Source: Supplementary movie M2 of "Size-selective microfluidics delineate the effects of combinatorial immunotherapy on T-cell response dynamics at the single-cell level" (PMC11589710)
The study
The authors build a PDMS microfluidic chip meant to pair single cells of very different size, and use it to study contacts between mouse bone marrow-derived macrophages (about 16–20 µm) and OT-1 CD8+ T cells (about 3–4 µm).

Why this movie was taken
It documents the third of four loading steps. Each repeated unit is one trap, with a large-cell capture cup, a small-cell capture cup, a pairing compartment between them, and support pillars on either side. Macrophages were loaded in the earlier steps; here the flow direction is reversed and T cells are drawn from the other side of the device at 1 µl/min. The view is a single greyscale panel of many traps, with no fluorescent marker evident. No clock, scale bar or labels are printed, so frame interval and scale are unknown; cell types are taken from the text, not from labels.

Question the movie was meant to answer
When the flow is reversed, how do cells inside and outside the traps behave, and where do they end up?

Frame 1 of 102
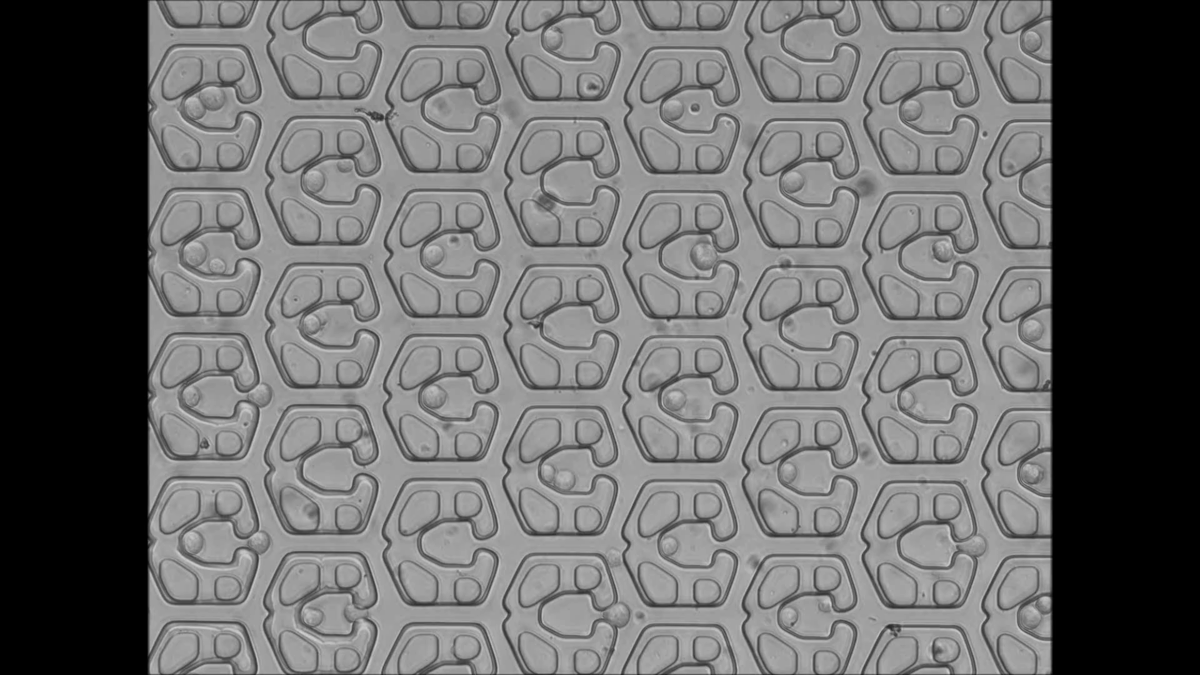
The system is an array of single-cell traps that uses cell size and flow to bring a macrophage and a much smaller CD8+ T cell together. Macrophages patrol tissue and can present antigen; OT-1 T cells recognise one ovalbumin peptide on MHC class I, so a defined contact allows their response to be followed cell by cell. Each trap has a compartment with a narrow-necked mouth and, on its opposite outer face, a small notch that is probably the T-cell cup. A macrophage, being deformable, can presumably be squeezed through the neck under pressure but held there when the push is gentler. Reversing the flow tests this: loaded macrophages should stay in, unloaded ones should leave, and T cells should lodge in the small cups.

Many compartments already hold one large, rounded cell, most likely a macrophage, usually against the closed end, where the earlier flow would have driven it. A few hold two, and several are empty. Other large cells sit outside at the mouths, apparently never pushed through. A couple rest just inside the neck, which could mean the reversal has begun, though one frame cannot show direction. The round shapes suggest cells not yet spread on the surface. Small dark bodies in the channels could be T cells or debris, and few cups are clearly occupied.

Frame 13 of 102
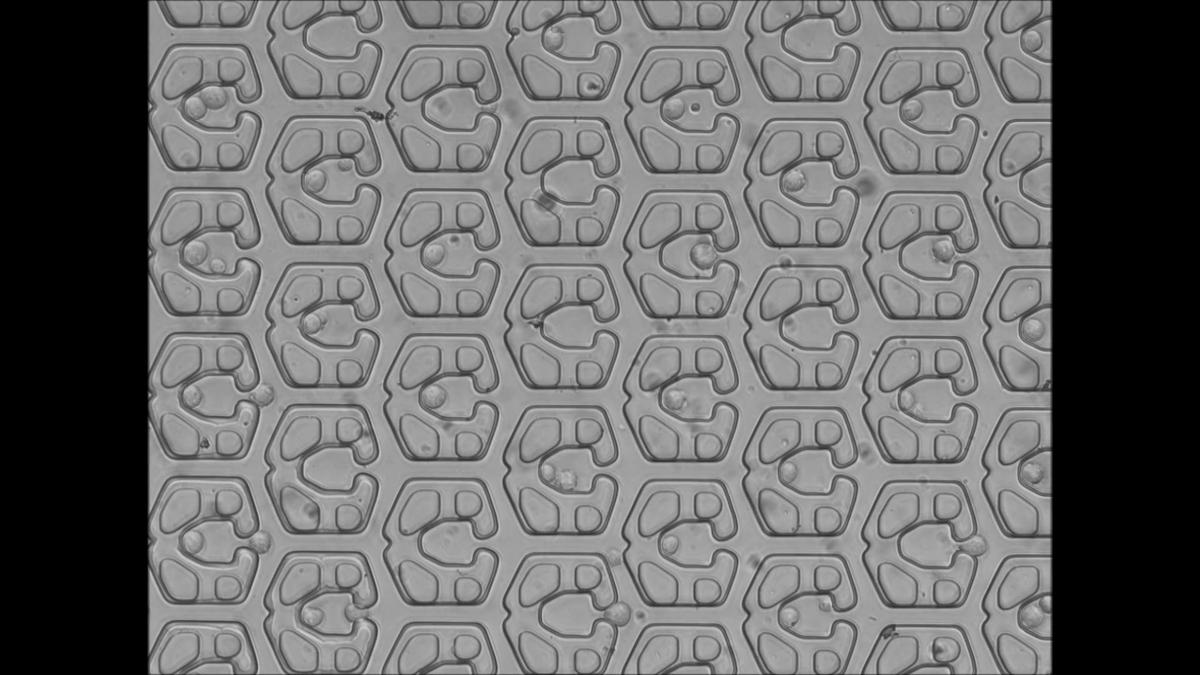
The reversed flow has not yet clearly acted on the enclosed macrophages. Allowing for a slight shift of the whole field, those that can be followed keep their places at the closed end to within about a twentieth of a cell diameter, and a waiting cell outside one mouth is nudged by no more than that. Shifts this small show neither drag nor crawling; the flow is probably still building up, or the cells are still held by weak adhesion.

No macrophage has crossed a neck in either direction, and the cells outside the mouths still linger there. Three macrophages do change: two in singly loaded traps and one of a pair now look rougher and more granular, while their neighbours stay smooth. A small focus change comes at about the same time, so rolling or rising slightly, bringing a textured surface into focus, is the likeliest reading. Ruffling or early blebbing is also possible, since only some cells respond. No T cell has clearly lodged in a small cup, so pairing has not visibly begun.

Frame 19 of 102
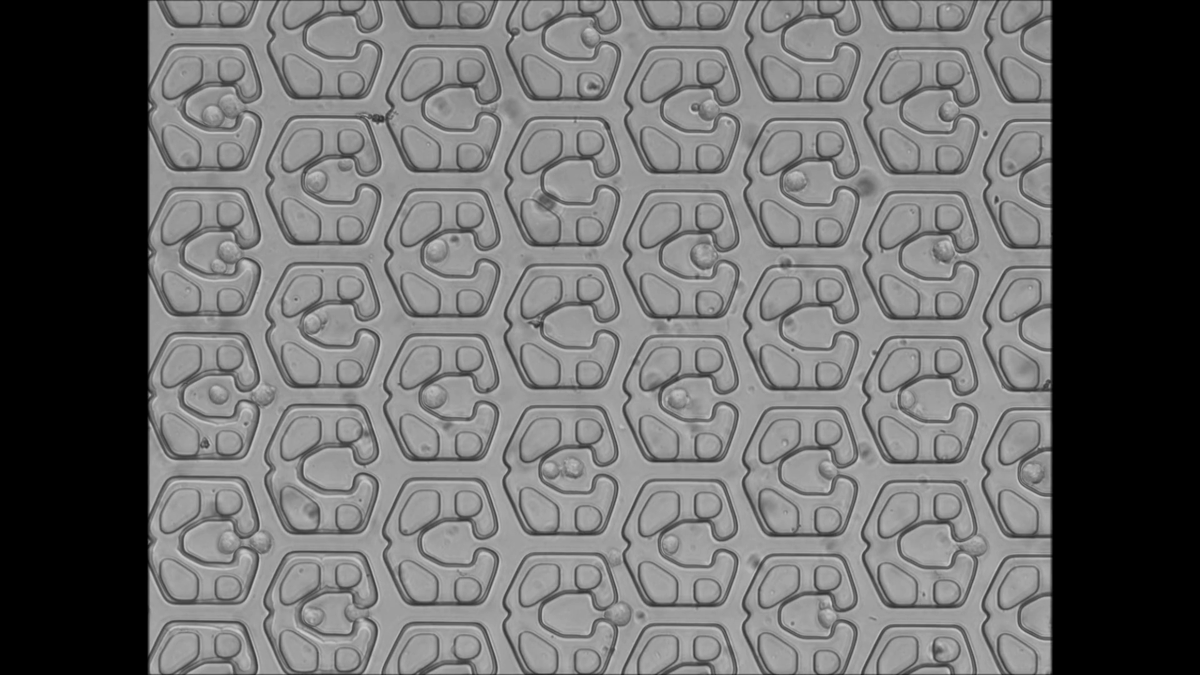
The reversed flow now carries many enclosed macrophages across their compartments, and the necks hold them. At least six have gone from the closed end to the inner side of the mouth, nearly all in one abrupt, shared step followed by stillness. That timing favours a rise in flow over crawling. Fluid must therefore enter at the "closed" end, probably through a gap too small for a macrophage. None is seen squeezing out, so the drag seems too weak to deform these stiff, rounded cells through the neck.

The response is uneven. Several macrophages stay put, and one drifts slowly to mid-compartment, probably because surface adhesion or local flow differs between traps. One enclosed pair has shifted together, while a smaller neighbour in another trap stayed as the macrophage moved past it.

The cells outside the mouths have not been swept off, so adhesion probably holds them; one now sits opposite a retained macrophage across the neck. No T cell has clearly entered a small cup.

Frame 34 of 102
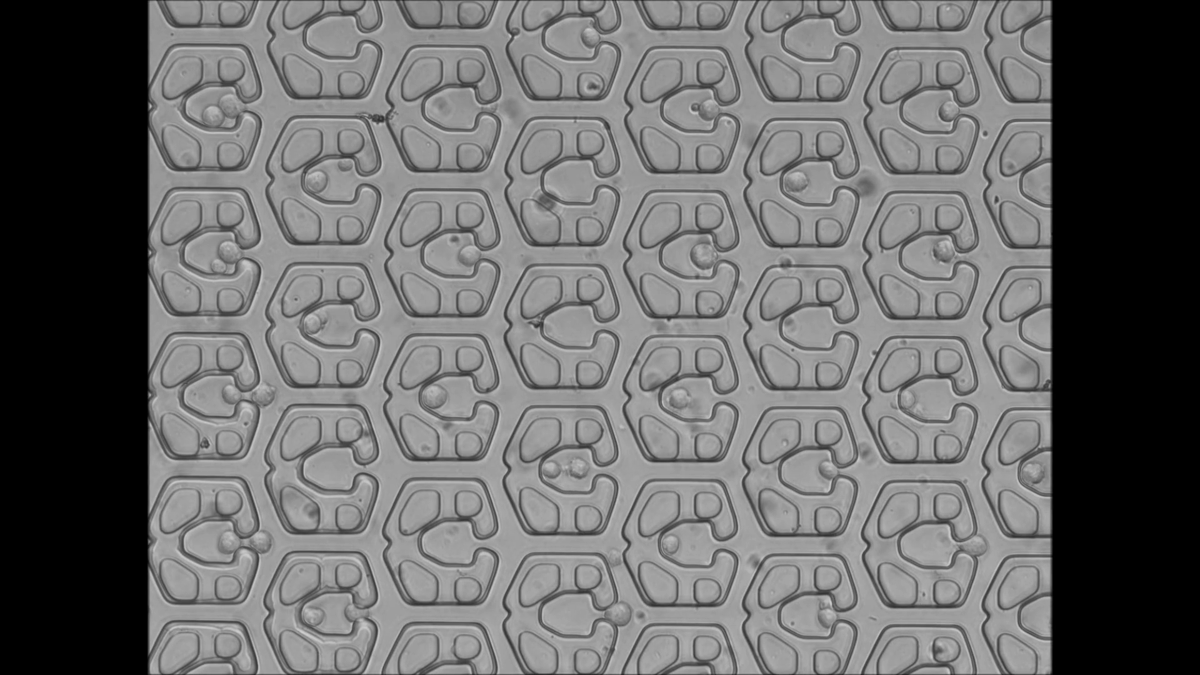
The remaining macrophages are now letting go one at a time, which suggests a steady drag acting on cells that are held with different strength. One that had stayed near the closed end through the shared step crosses its compartment quickly and stops at the neck, while a small dark body beside it barely moves and is probably stuck to a surface. The slow mid-compartment drifter also reaches its neck, opposite the cell outside; that outer cell may partly plug the mouth and slow the flow there.

In one pair, the macrophage nearer the mouth edges away from its partner, opening a gap, so any bond between them is weak. At least six others do not move. Macrophages attach readily to many surfaces, so these have probably formed firmer contacts, though weaker local flow would look the same.

Cells already at the necks stay rounded and retained, those outside remain in place, and no T cell has clearly reached a small cup.

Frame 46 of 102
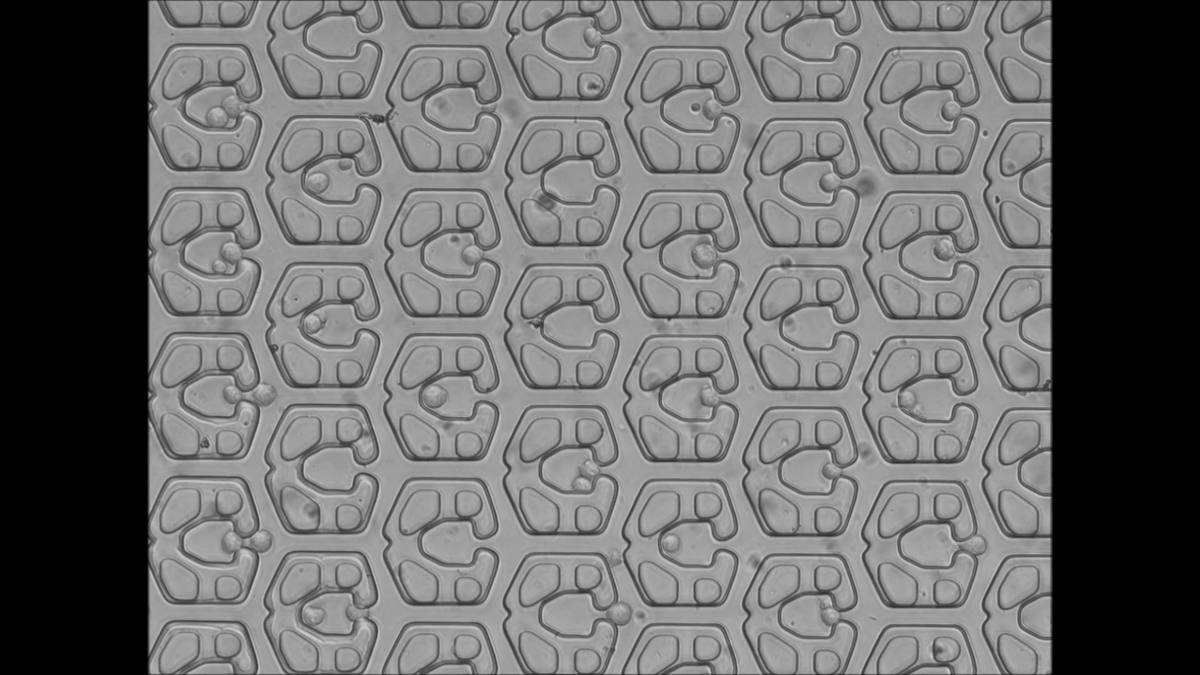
A second surge of reversed flow has probably pulled free several macrophages that had held on. Three traps change together and abruptly late in the interval: one macrophage leaves its closed end for the neck, another finishes a slow drift and jumps there, and the separated pair is swept to the mouth, ending pressed side by side. A fourth macrophage, at the edge of view, leaves its place in the same step. My earlier idea of steady drag releasing cells one by one is therefore incomplete; bursts of flow seem to matter too.

Several macrophages already at necks sit slightly deeper, as a stronger push would produce, yet none is seen passing through. Their cortex and nucleus probably resist this load. About six others still hold near the closed end, and the outside cells remain.

A small dark body now rests on one trap's outer wall near its notch; it could be a T cell or debris, and is not clearly captured.

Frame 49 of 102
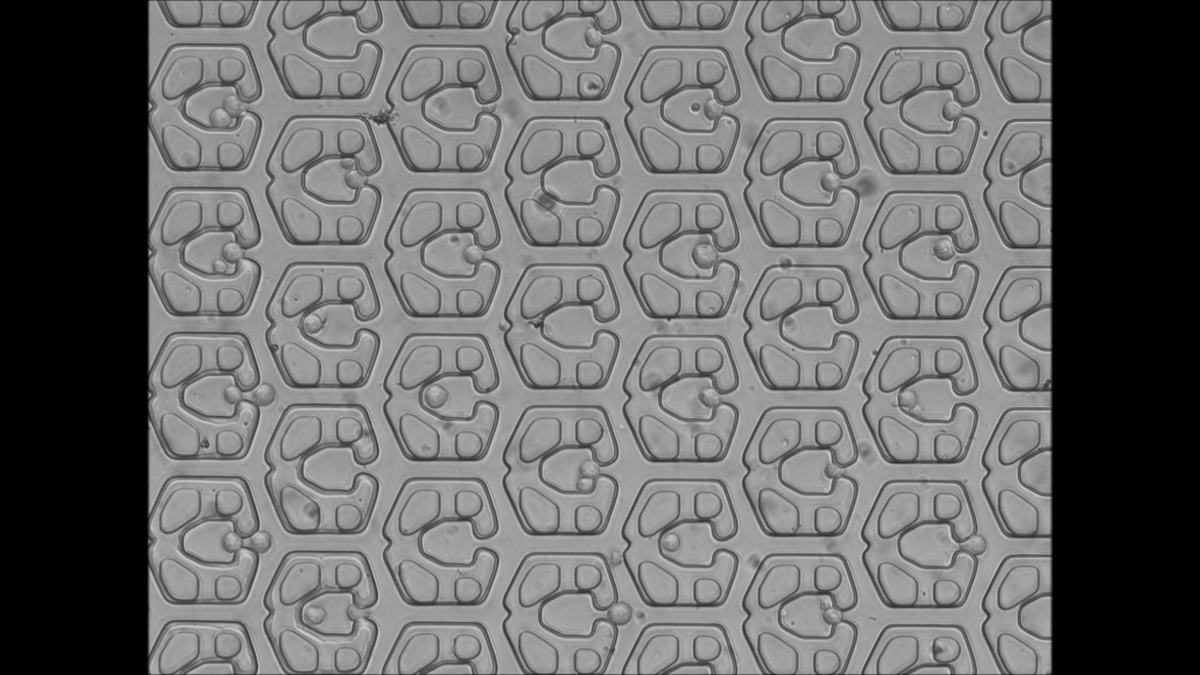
A third push of reversed flow is probably now loading the whole array. One macrophage loses its hold at the closed end and is carried to the neck, where it lodges with its leading edge in the opening. In the same step many macrophages already at necks settle slightly deeper, by up to about 4% of a cell diameter, while the trap walls stay still. One is drawn in much further: its leading edge advances by about a fifth of a diameter into the constriction. Another is nudged slightly off its closed end, and two nearby do not respond. A shared rise in drag, with attachment strength deciding which cell lets go, explains this better than one cell detaching by itself.

A smaller rounded body on the same compartment's wall hardly moves and now sits beside the arriving macrophage. It is probably stuck to the wall; this closeness does not show T-cell capture or recognition.

No macrophage passes a neck, and those outside remain in place. The first small bodies now reach the outer faces: one, about two-fifths of a macrophage's width, lies just outside a notch and could be an arriving T cell, and another appears at a second notch. A fibrous clump bridging two traps looks denser, probably from snagged material.

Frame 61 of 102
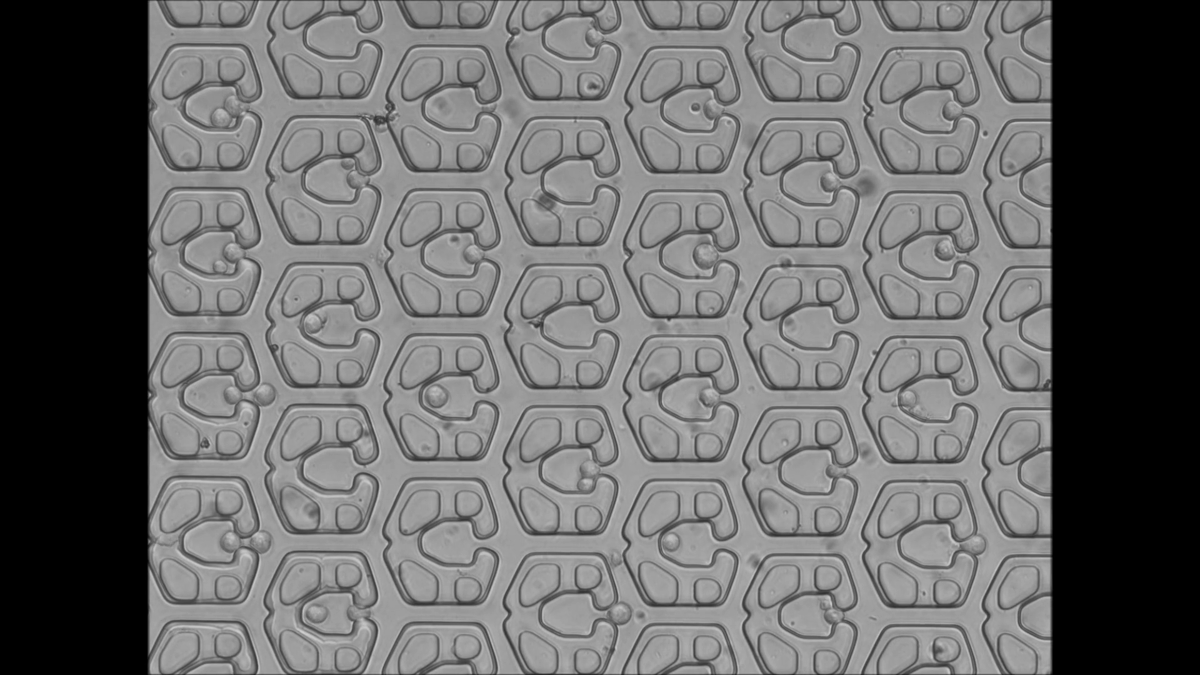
Small cells or fragments are now being delivered to the outer faces of the traps, and some are already being drawn through the outer wall. New material lies at about nine notches, up from three, while the macrophages have nearly come to rest. The compact body that waited outside one notch has passed to the inner side of the wall. In another trap, a soft body enters at the notch and stretches as a thin sheet across the space toward the compartment. Fluid therefore enters behind the notches, probably through a shallow gap that makes a cell flatten to get in. Several compact bodies are roughly two-fifths of a macrophage's width, bigger than the stated T-cell size but plausible for lymphocytes. Without a marker, fragments remain possible.

A faint granular body arrives beside one notch and lingers without entering. The fibrous clump between two traps gains rounded bodies, so it is probably catching small cells before they reach cups.

No macrophage crosses its compartment or passes a neck, though one stays drawn out in the constriction. Those still near the closed end withstand the present drag, probably through adhesion, although one drifts off slightly. The outside cells stay put.

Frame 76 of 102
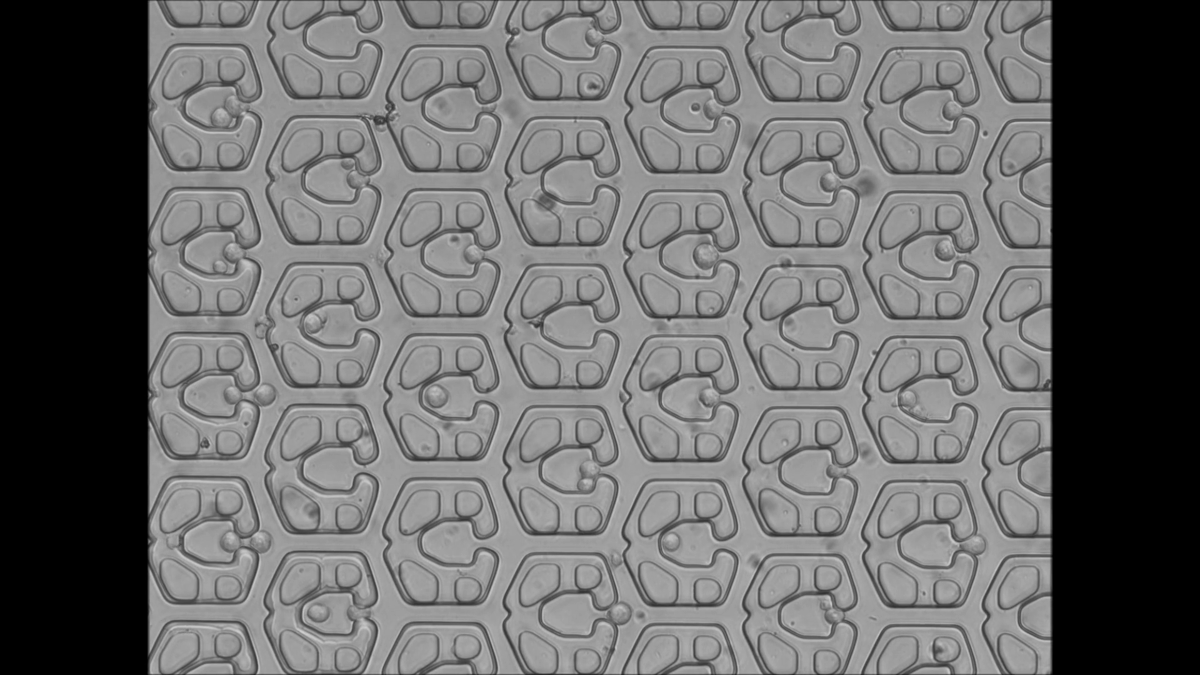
Reversed flow keeps forcing soft bodies inward through the narrow passages behind the notches. The sheet that had stretched across one passage gathers into a squarer mass and comes to rest against the outside of the compartment's closed end; that compartment holds a macrophage at its neck. The mass is about half a macrophage's width, too large for the stated T-cell size but in keeping with a small cell pressed flat. A clump or cell remnant would look similar. It has not reached the compartment or touched the macrophage.

The same process shows elsewhere. A dark body at one notch moves partly to the inner side of the wall, and a newly arrived one slants in through another notch. At a third, a compact body lands about mid-interval beside a trap with a macrophage at its neck and stays outside, making it a fair T-cell candidate. Bodies that fade from a notch have therefore not necessarily been lost; some are being drawn inward. Late in the interval, a larger granular, irregular body arrives at another notch and stops outside, where it could block T cells from that cup.

Retained and adherent macrophages, and those outside the mouths, essentially hold their positions.

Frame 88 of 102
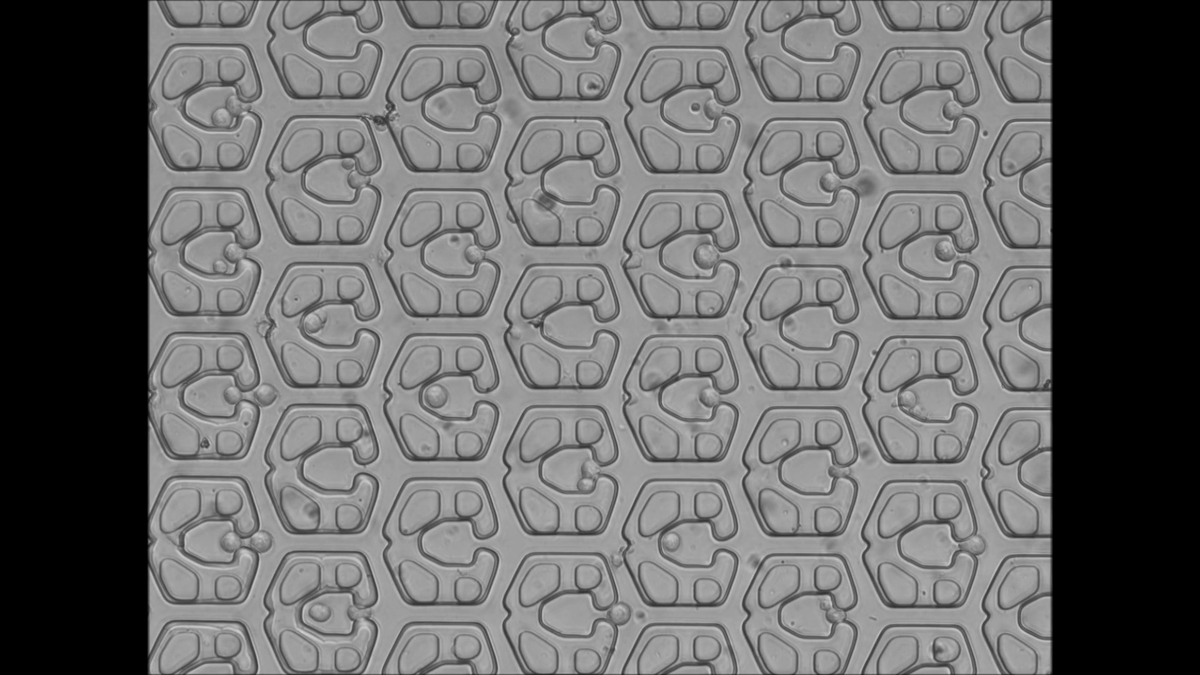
Delivery to the outer notches has picked up, and the way the bodies change shape suggests that soft cells are being squeezed flat as they enter. About seventeen notches now hold new material, up from twelve, with several arrivals close together around mid-interval, which fits a shared pulse of flow. In one trap a compact body lands at the notch and, by the next view, has become a pale crescent behind the wall. In another, the body that arrived earlier shrinks on the outside while a pale fan grows inside. A third stays half in and half out. The pale, spread look is therefore probably a compact cell flattened in a shallow gap, and need not mean debris. A broader pale body, about three-quarters of a macrophage's width, and a granular one partly through its notch may still be clumps, larger cells or dying cells.

These bodies are probably T cells for the most part, but none can be identified without a marker.

At two necks, macrophages appear flatter and slightly deeper, so the load is probably deforming them, but neither passes through. The other enclosed and outside macrophages stay put. No T cell–macrophage contact is evident.

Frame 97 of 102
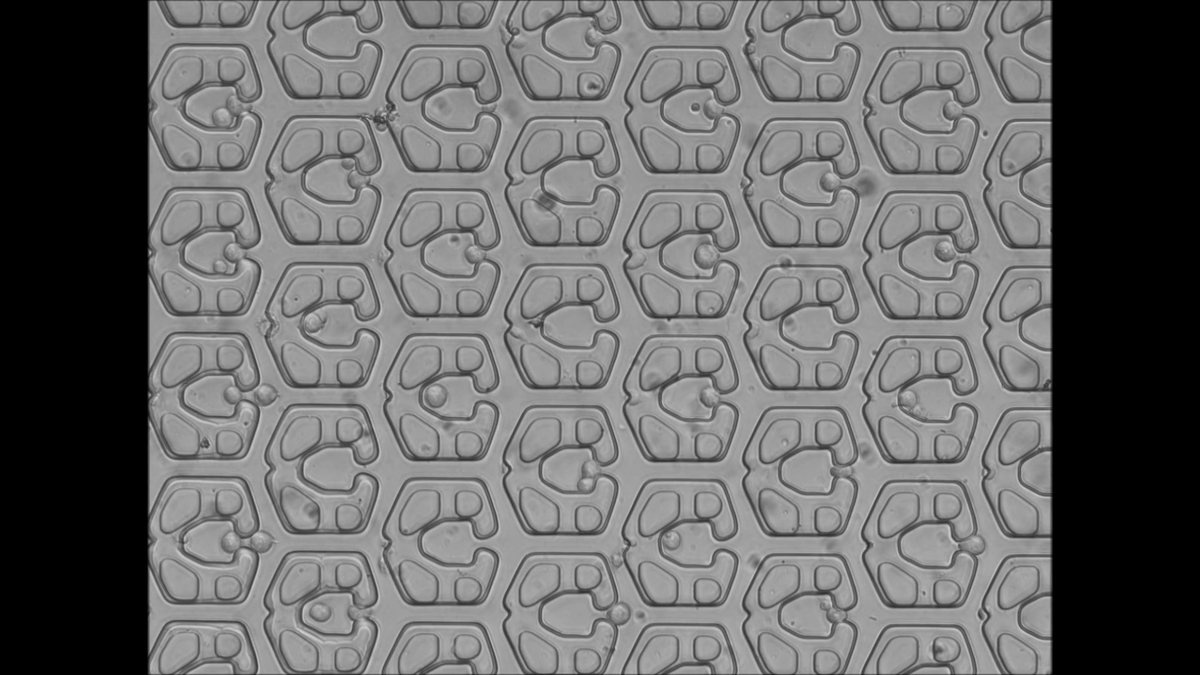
Reversed flow brings compact bodies to more notches and drives one soft body to the edge of a compartment. About twenty-one notches now hold new material, up from seventeen. In the trap whose paired macrophages sit at the neck, a small dark body reaches an empty notch by about mid-interval and stays, as a T cell held by weak inward flow would do. A few notches receive a second body, so an occupied cup does not fully exclude later cells. Pale, irregular material also gathers beside one trap with no enclosed macrophage, so arrival depends on local flow rather than on attraction to macrophages.

The body pressed against the outside of one compartment's closed end now begins to bulge through its wall line into the compartment, the furthest inward any has come. Its macrophage sits at the neck across the compartment, so no contact is visible there or elsewhere. In an empty trap, a pale body draws out further along the passage. The fibrous clump continues to snag material.

Most macrophages at necks, at closed ends and outside keep their positions. One at a neck slides further in by nearly a fifth of a diameter but does not pass. A surface change on one enclosed macrophage may be early blebbing or just a focus shift.

